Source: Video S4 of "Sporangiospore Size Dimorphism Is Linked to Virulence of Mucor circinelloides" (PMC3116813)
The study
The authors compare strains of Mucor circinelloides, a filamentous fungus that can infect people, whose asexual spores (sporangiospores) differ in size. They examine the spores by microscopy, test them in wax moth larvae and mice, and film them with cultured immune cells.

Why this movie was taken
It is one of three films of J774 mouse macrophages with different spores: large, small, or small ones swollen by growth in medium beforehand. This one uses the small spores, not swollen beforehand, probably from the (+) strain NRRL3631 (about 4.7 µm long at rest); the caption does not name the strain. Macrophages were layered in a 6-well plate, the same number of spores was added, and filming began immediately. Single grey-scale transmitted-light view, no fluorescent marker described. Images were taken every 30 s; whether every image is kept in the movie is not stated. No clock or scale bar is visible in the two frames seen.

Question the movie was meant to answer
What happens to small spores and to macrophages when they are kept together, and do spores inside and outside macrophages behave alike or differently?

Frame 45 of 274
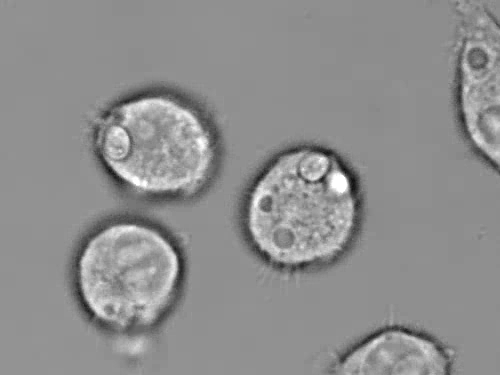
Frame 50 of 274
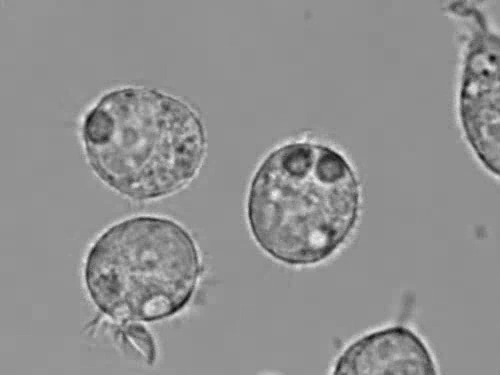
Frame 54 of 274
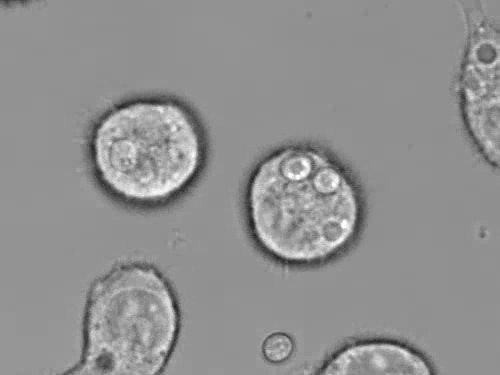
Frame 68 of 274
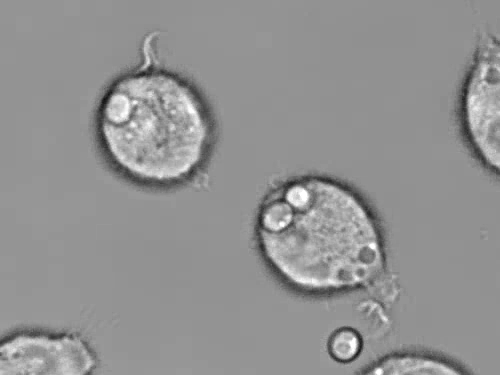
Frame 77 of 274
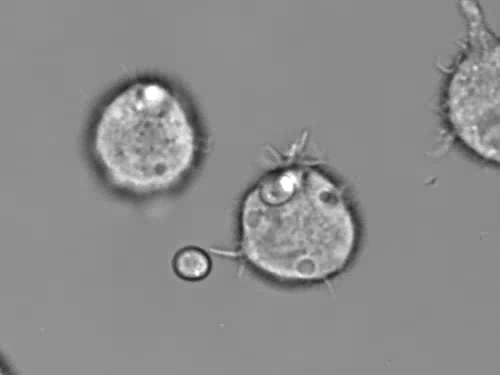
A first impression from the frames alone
Spores stay at the cell edge and usually mark the rear, so cargo and front are opposed. Spores remain near the cell edge for most of the movie, and fronts often form on the opposite side (frames 68, 145, 157, 172, 227, 242). The upper cell also moves off with its spore at the rear (frame 164). Large bead phagosomes in J774 cells have been reported to move toward the nucleus within minutes, so this position is unexpected. The cargo could bias polarity, migration could sweep stiff cargo to the rear, or live spores could stall phagosome maturation and inward transport. Exceptions exist: ruffles beside the cargo at frame 116 and cargo-first movement at frames 211-215.

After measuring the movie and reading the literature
Swallowed spores sit aside; front link unproven
In two filmed mouse macrophages, swallowed fungal spores stayed mostly off to one side of the cell, but the cell's ruffling front pointed away from them no more often than chance could explain and sometimes formed right on top of them.

Macrophages usually carry swallowed particles toward the nucleus. The first reader saw Mucor spores staying at the edge of J774 cells, usually opposite the ruffling front, and proposed that cargo steers the cell, that movement sweeps cargo rearward, or that live spores stall inward transport.

The decisive test, many cells with beads or killed spores, cannot be run here. With two cells, the opposed front does not pass. Grouped into episodes, so that a long-lasting front counts once, the main cell has 7 of 18 above 120 degrees and 6 of 18 below 60 (p=0.40). The upper cell leans to opposition (10 episodes, p=0.058); pooled p is 0.13. Raw samples look stronger, 27 of 49 and 11 of 18 above 120 degrees, and an automatic detector agrees, but neighbouring samples are not independent. Ruffles also form right over the cargo, at 108-124 and 208-212. In Video S5 only 2 of 8 samples reach 120 degrees; in S3 one cell is opposed in two frames.

The edge position is better supported, in one of two cells throughout. In the main cell 72% of 98 marks are within 5 px of contact with the outline, against 21-31% at random. This rests on hand marks and an assumed radius, and an automatic outline that includes the halo did not reproduce it. The upper cell's spore moves inward after about frame 120.

Nor is this position clearly unexpected. The cell is about four spore diameters wide and its nucleus is off centre, so a spore beside the nucleus also lies near the edge. The spore is well away from the nucleus side in 18 of 23 samples in the upper cell and 6 of 6 in S5, but in only 5 of 11 in the main cell, where the gap to the nucleus is small. The nearest study, of beads in J774 cells, measured distance to the nucleus and used smaller particles.

Best reading: ordinary layout, with cargo in the granular cytoplasm beside the nucleus, and a wandering front. Where the microtubule centre lies is untested. Sweeping is a live rival: the main cell moves 84 px away from its spores in 220-240, though only 7 px in another opposed run. Steering and stalled transport are untested.

The paper pictures both arrangements in Figure 3, SS row, without comment. A two-ended pattern of fronts, opposite or over the cargo, reaches p=0.017 pooled, but was chosen after looking and S5 speaks against it. It is at most a hint.

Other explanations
1. Chance plus slow turning, for the front angle only (about 50%; compatible with the best explanation). For: 28 pooled episodes, p=0.13. Against: both cells and both methods lean the same way; B alone p=0.058.
2. Movement sweeps cargo to the rear (about 20%). For: A moves 84 px away from its spores in 220-240 and B moves off with its spore behind at 160-164. Against: A is stably opposed in 144-168 with 7 px of movement, and moves partly toward the spore side in 188-208.
3. Cargo biases polarity (about 10%). For: long opposed runs, two-ended angles (pooled axial p=0.017, post hoc). Against simple blocking: ruffles directly over the cargo at 108-124 and 208-212 and a ruffle near a spore in Fig. 3, SS right.
4. Live spores stall maturation and inward transport (about 10%). For: a review says M. circinelloides blocks maturation (PMC7344864). Against: spores lie at or close to the nucleus in A, and B's spore moves inward. Untested without markers or killed spores.
5. Projection, focus or outline error (about 10-15% for the edge result). For: the automatic outline does not reproduce it, and the fraction depends on the assumed radius. Against: contact with the outline is visible in zooms.

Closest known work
Nearest: PMC5719076 (opened by passages): J774 cells with 1-3 micrometre IgG beads; 3 micrometre phagosomes move persistently to the nucleus and only 6% leave by more than 5 micrometres. Same cell line and cargo-position question; differs in beads, smaller size, minutes, and distance measured to the nucleus. Not contradicted by a spore near both nucleus and edge. Left as new: only the uncontrolled relation of cargo to front in two cells.
PMC7900162 (opened): review; the microtubule centre usually lies behind the nucleus in migrating leukocytes; no cargo.
PMC12307229 (abstract only): nucleus usually forward, reversible in dense surroundings.
PMC10849972 (opened by passages): macrophages restrict M. circinelloides swelling; nothing on fronts in the passages read.
PMC7344864 (opened by passages): maturation block by M. circinelloides.
Searches for engulfed cargo at the rear of macrophages: no direct report found.

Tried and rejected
Automatic edge depth from the cell mask: the outline contains the halo; not used for the edge claim, but it counts as a failure to reproduce. Frame-by-frame p values: rejected, fronts persist; shifts and episodes used. Nuclear-side fronts as a rule: rejected (1 of 6 in S5). S3 elongated cell at 150-178: rejected, its tapered end is the growing germ tube. My earlier statement that cell A hardly moves during its opposed runs: wrong for 220-240, corrected. Template tracking of the free spore as a stage reference: failed at the image border (scores mostly below 0.6).

